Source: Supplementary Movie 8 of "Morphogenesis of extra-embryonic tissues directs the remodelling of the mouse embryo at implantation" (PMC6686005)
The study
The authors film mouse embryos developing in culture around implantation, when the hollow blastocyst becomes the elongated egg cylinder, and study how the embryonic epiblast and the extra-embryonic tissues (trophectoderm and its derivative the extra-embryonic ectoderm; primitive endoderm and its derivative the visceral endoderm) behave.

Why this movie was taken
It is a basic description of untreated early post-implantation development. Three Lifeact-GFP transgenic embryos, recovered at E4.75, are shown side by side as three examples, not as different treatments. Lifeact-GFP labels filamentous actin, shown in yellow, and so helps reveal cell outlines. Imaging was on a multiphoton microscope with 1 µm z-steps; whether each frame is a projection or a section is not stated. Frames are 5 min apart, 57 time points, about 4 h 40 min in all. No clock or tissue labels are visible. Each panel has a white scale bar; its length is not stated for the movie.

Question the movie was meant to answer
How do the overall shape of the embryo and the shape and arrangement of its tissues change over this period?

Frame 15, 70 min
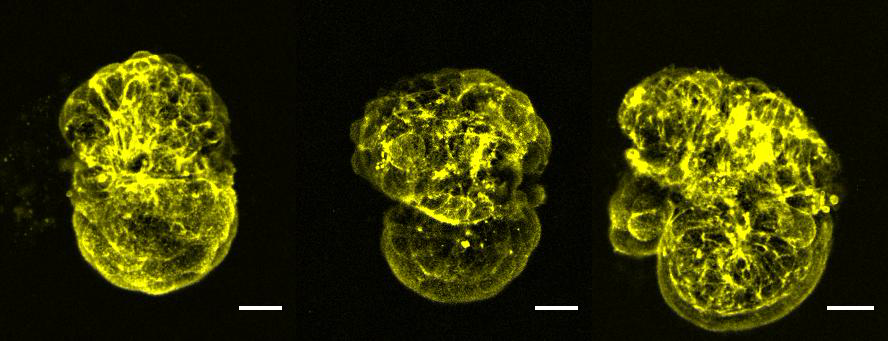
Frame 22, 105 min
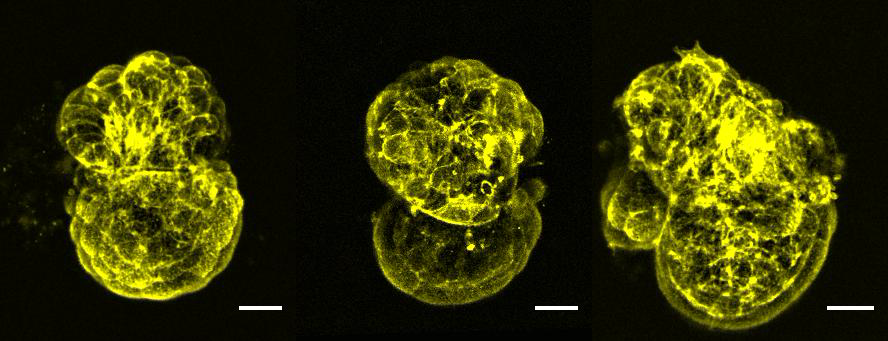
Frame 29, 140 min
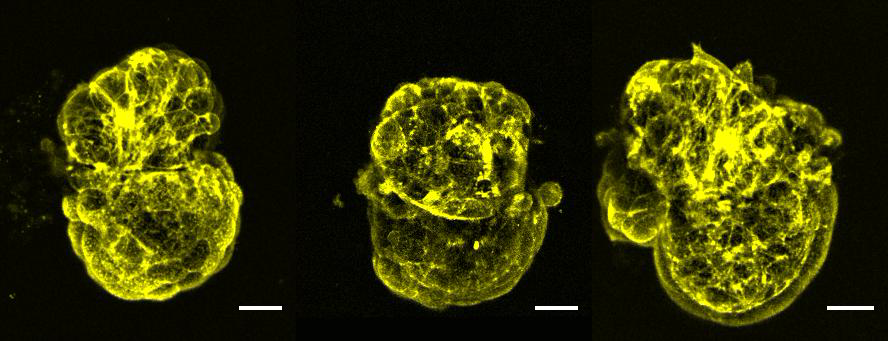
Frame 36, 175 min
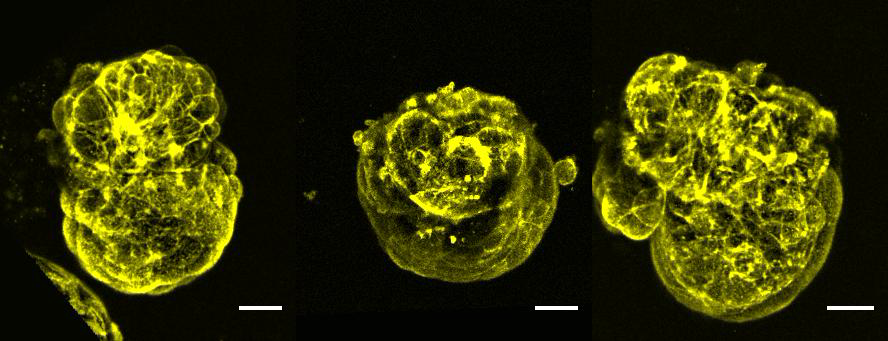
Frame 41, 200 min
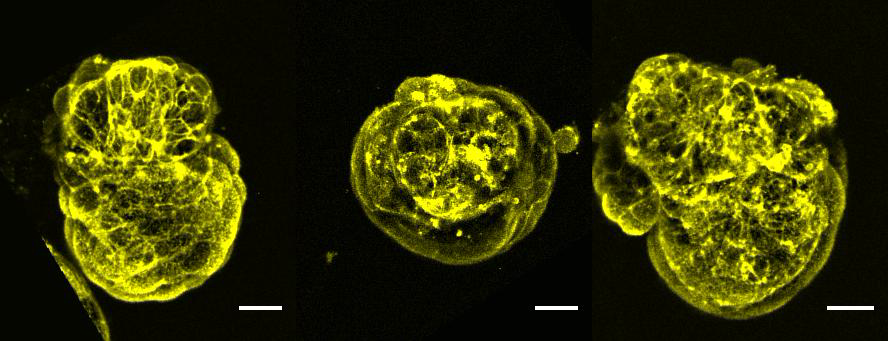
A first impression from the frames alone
Tall actin-rich surface peaks continue into a cable that leads to the inner focus, then collapse before the surface flattens. Frames: the surface is drawn into a sail-like peak from about 95 min, with a bulbous tip at 110 and 135 min and fine hairs at 150 min. A second peak stands beside it from about 120 to 200 min. A thick F-actin cord runs along the outline from the first peak's base, and at 150 min another runs inward toward the star focus. By 160 min the first peak is gone, the surface is flatter and the inward streak stands out. The notes do not mention the peaks. Inference: a remnant of mural trophectoderm or a surface attachment may be under tension, so the streak could partly reflect external pulling or release and not only self-driven folding. Protrusive trophoblast cells are an alternative.

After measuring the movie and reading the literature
Short-lived trophoblast spikes probably do not drive folding
In one of three filmed mouse embryos, actin-rich spikes grew on the outer trophoblast surface and the tallest vanished within five minutes, but the inner actin streak was already there beforehand, so the spikes look more like ordinary motile trophoblast cells than a cord pulling on the embryo.

Three things this claim needs could not be tested: which cells make the peaks (no marker), whether cord and peak touch (no depth), and whether force passes between them (no cut, five-minute frames). What follows rests on one embryo of three and one loss event.

In that embryo tall actin-rich peaks do rise from the free trophectoderm-derived surface. The first is clear from about 100 min, changes between bulb, spike and fork, and stands 17-28 px high. It measures 22 px at 150 min and 1 px at 155 min, leaving faint hairs. A second sail remains beside it, and the epiblast and side lobe hardly change, so the loss is local. The start is less clean, since the embryo tilted at that moment.

The proposed order is not borne out. The streak stood at 1.8 times background while the peak was still tall, dipped to 1.6, then rose to 2.15. The surface levelled through a shoulder rise that ran from 105 to 210 min without a break. Tissue at the base moved about one pixel at the loss. In embryo 2 a bright inner arc is present with no tall polar peak in sampled frames.

Some measurements go the other way. Peak height correlates with focus saturation (r=0.46) and inversely with the streak (r=-0.39), and the focus fall at the loss is among the four largest of 24. A shared slow trend would do the same, and frame-to-frame changes correlate weakly (0.36, 0.06).

The shapes suggest motile trophoblast. Comparable protrusions appear in 3 of 4 other movies opened, the full sequence in none. My detector was too unspecific to prove absence elsewhere.

The paper does not discuss the peaks; I looked at Fig. 6 and Supplementary Figs 8-11. Fig. 6b shows this embryo's apical area falling before the loss, if its order and clock match. The nearest paper, PMC10476174, already shows actin-rich trophoblast protrusions at this stage, and PMC8826647 shows that releasing trophectoderm tension triggers constriction. What remains new is the timing of one peak in one embryo. I put protrusive trophoblast at 0.65, a released tether at 0.15 and real coupling of either kind at about 0.1.

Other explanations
1. Tether or residual mural tissue under tension, released at 150-155 min: 0.15. For: straight oblique outline and cord at the peak base in frames 27-31, abrupt loss, focus-height correlation and focus fall, known effect of releasing trophectoderm tension. Against: no visible attachment beyond the tip (an unlabelled one would be invisible), wandering tip, streak present before loss, base move only 1.1 px. Deciding tests (brightfield, laser cut, second-scale imaging) not possible here.
2. Rolling or a change of projection moving the peak in and out of profile: 0.12 as main cause, and a real contributor at the start. For: -1.6 deg turn at frame 21, rapid texture changes at 26 and 32. Against: peak shape changes frame to frame; peak 2 stays when peak 1 goes.
3. Blebbing or dying cells: 0.06 for peak 1, likelier for the later bulb. Against: hairs and flat sails. No death marker.
4. Encoding or brightness artefact: 0.02. Background 9.1-9.5 throughout.

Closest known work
Nearest: PMC10476174 (passages opened). Same: Lifeact-GFP, E4.75, mural trophoblast filopodia/lamellipodia, adhesion-linked tension release proposed. Differs: cells in contact with uterine tissue or gel; here a free surface and no identity marker. Left as new: only the timing in one embryo, peaks on the free proximal surface and one loss relative to the inner streak.
PMC8826647 (passages opened). Same: release of trophectoderm tension (laser ablation; mural removal at E4.5) leads to polar constriction and invagination. Differs: deliberate release and no natural peak.
PMC7816124 (passages opened). Same: actin-cable-like network in polar trophectoderm. Differs: fixed embryos and no surface peak.
PMC10157138 (passages opened). Disputes folding, reports actin accumulating centrally in ExE, and raises mechanical damage after Reichert's membrane removal. Differs: no peaks in passages read.
Search openings only; no closer sighting found in three focused and one further search, which cover titles and abstracts only.

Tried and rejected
Panel correlation: the dip at 31>32 is matched at frames 8, 21, 26, 38 and 42, so it is not proof of an event. Opening-based detection misses frames and fires on lobes and dim rims in other panels, so it cannot show absence; heights come from the chord measure. One script failed and was rerun as a check, which was truncated after frame 43; a check was cut at frame 45. The streak score searches for the brightest line and so reads 1.1-1.4 with no obvious streak. Peak-focus and peak-streak correlations suit coupling but largely share a slow trend (differences 0.36 and 0.06), with autocorrelated frames and no significance claimed. Focus saturation is a display measure, not an actin amount. Global refocus rejected as the sole cause of loss, since peak 2, epiblast and lobe persist.

